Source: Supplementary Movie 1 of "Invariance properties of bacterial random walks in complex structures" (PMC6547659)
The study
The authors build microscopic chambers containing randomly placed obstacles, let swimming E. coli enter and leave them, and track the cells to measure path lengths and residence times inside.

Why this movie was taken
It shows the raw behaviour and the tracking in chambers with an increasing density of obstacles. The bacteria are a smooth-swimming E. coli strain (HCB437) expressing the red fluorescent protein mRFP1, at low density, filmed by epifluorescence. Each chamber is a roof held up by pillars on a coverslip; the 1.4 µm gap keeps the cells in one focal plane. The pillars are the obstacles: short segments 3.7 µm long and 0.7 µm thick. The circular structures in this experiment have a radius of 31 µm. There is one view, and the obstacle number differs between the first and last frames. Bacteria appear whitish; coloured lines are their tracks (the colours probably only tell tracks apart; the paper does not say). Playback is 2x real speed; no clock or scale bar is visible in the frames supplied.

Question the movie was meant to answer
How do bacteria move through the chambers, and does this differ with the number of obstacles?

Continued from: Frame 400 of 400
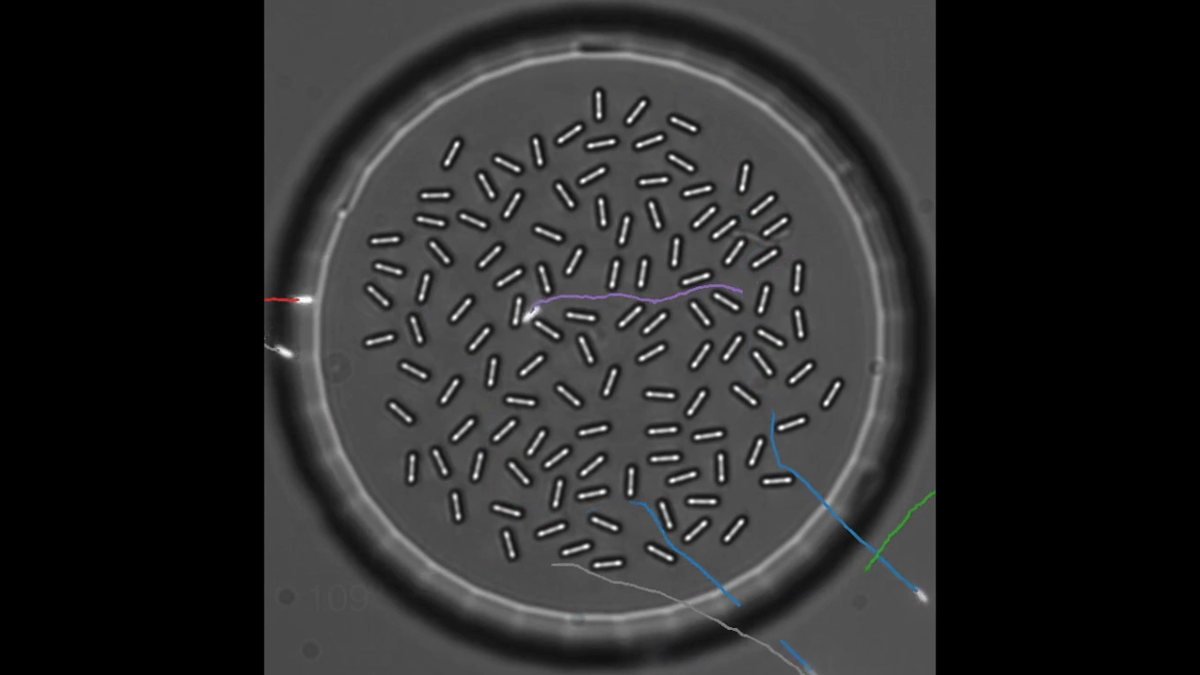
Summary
Each E. coli cell is pushed by a flagellar bundle that, in this smooth-swimming strain, rarely comes apart. Its heading therefore changes mostly when it meets a pillar, the rim or another cell. With 7 pillars (frames 1–93), cells exchanged quickly on long, often almost straight paths, with an occasional sharp turn along a pillar face. With 46 pillars (about frames 103–200), contacts became frequent. Some cells bent several times, some were turned straight back out and others threaded gaps. A few were briefly held, each for about two or three frames (around frames 157, 180, 190 and 197). With 76 pillars (about frames 208–300), realignment at successive pillars was common, yet one cell still crossed the whole chamber (frames 226–250). One dim cell came to rest against a pillar near frame 260 and had not left when the recording faded out more than 30 frames later. With 109 pillars, the bright visits at first stayed peripheral, but a dim, untracked cell passed through the lower-right pillars (frames 310–340), and by frame 400 one cell had crossed the interior and left and another was deep inside. Long arrest was thus seen once; every other hold was short, probably because contact rotates the body until the bundle can push it free.

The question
The movie answers partly. It shows clearly how the cells move: as smooth runs joined by deflections at obstacles. Bends become more frequent as pillars are added (compare frames 1, 123, 156 and 400), and contacts sometimes slow or briefly hold a cell. It does not show whether mean path length or residence time changes. Deflection prolonged some visits but shortened others (frames 123 and 156), so these effects could offset each other, while a single long stop would weigh heavily on a mean time. Theory predicts a mean path length set only by the domain's geometry when walkers enter homogeneously and without a preferred direction (PMC9672306), but this movie cannot test that. There are few cells per density, many label breaks, dim cells that are not tracked, and overlaid recordings around frames 91–110, 189–211 and 289–312.

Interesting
First, cells followed the roof rim repeatedly (frames 51, 134, 156 and 270–285), one of them over about 60°. The edge may guide swimmers and bias where and at what angle they enter. I am fairly sure of the following, less of the cause. Comparing edge curvatures, heights and entry-angle distributions would test it.

Second, slow or stopped individuals may dominate long residence times. One dim, wiggling cell covered about a quarter to a half of the distance of faster cells and took from about frame 100 to frame 196 to cross; another stopped altogether (frames 260–298). The slowness and the stop are clear; weak propulsion, adhesion or wedging are guesses. Staining flagella and measuring speed in open fluid would test them.

Third, one lower-right pillar delayed three cells in turn, two leaving by one end and the third by the other, while another passed its end freely (frames 180–200). Contact angle may decide between sliding and waiting, and which way the body turns. I am moderately confident, from few events. Faster imaging could relate dwell time to approach angle, body length and pillar orientation.

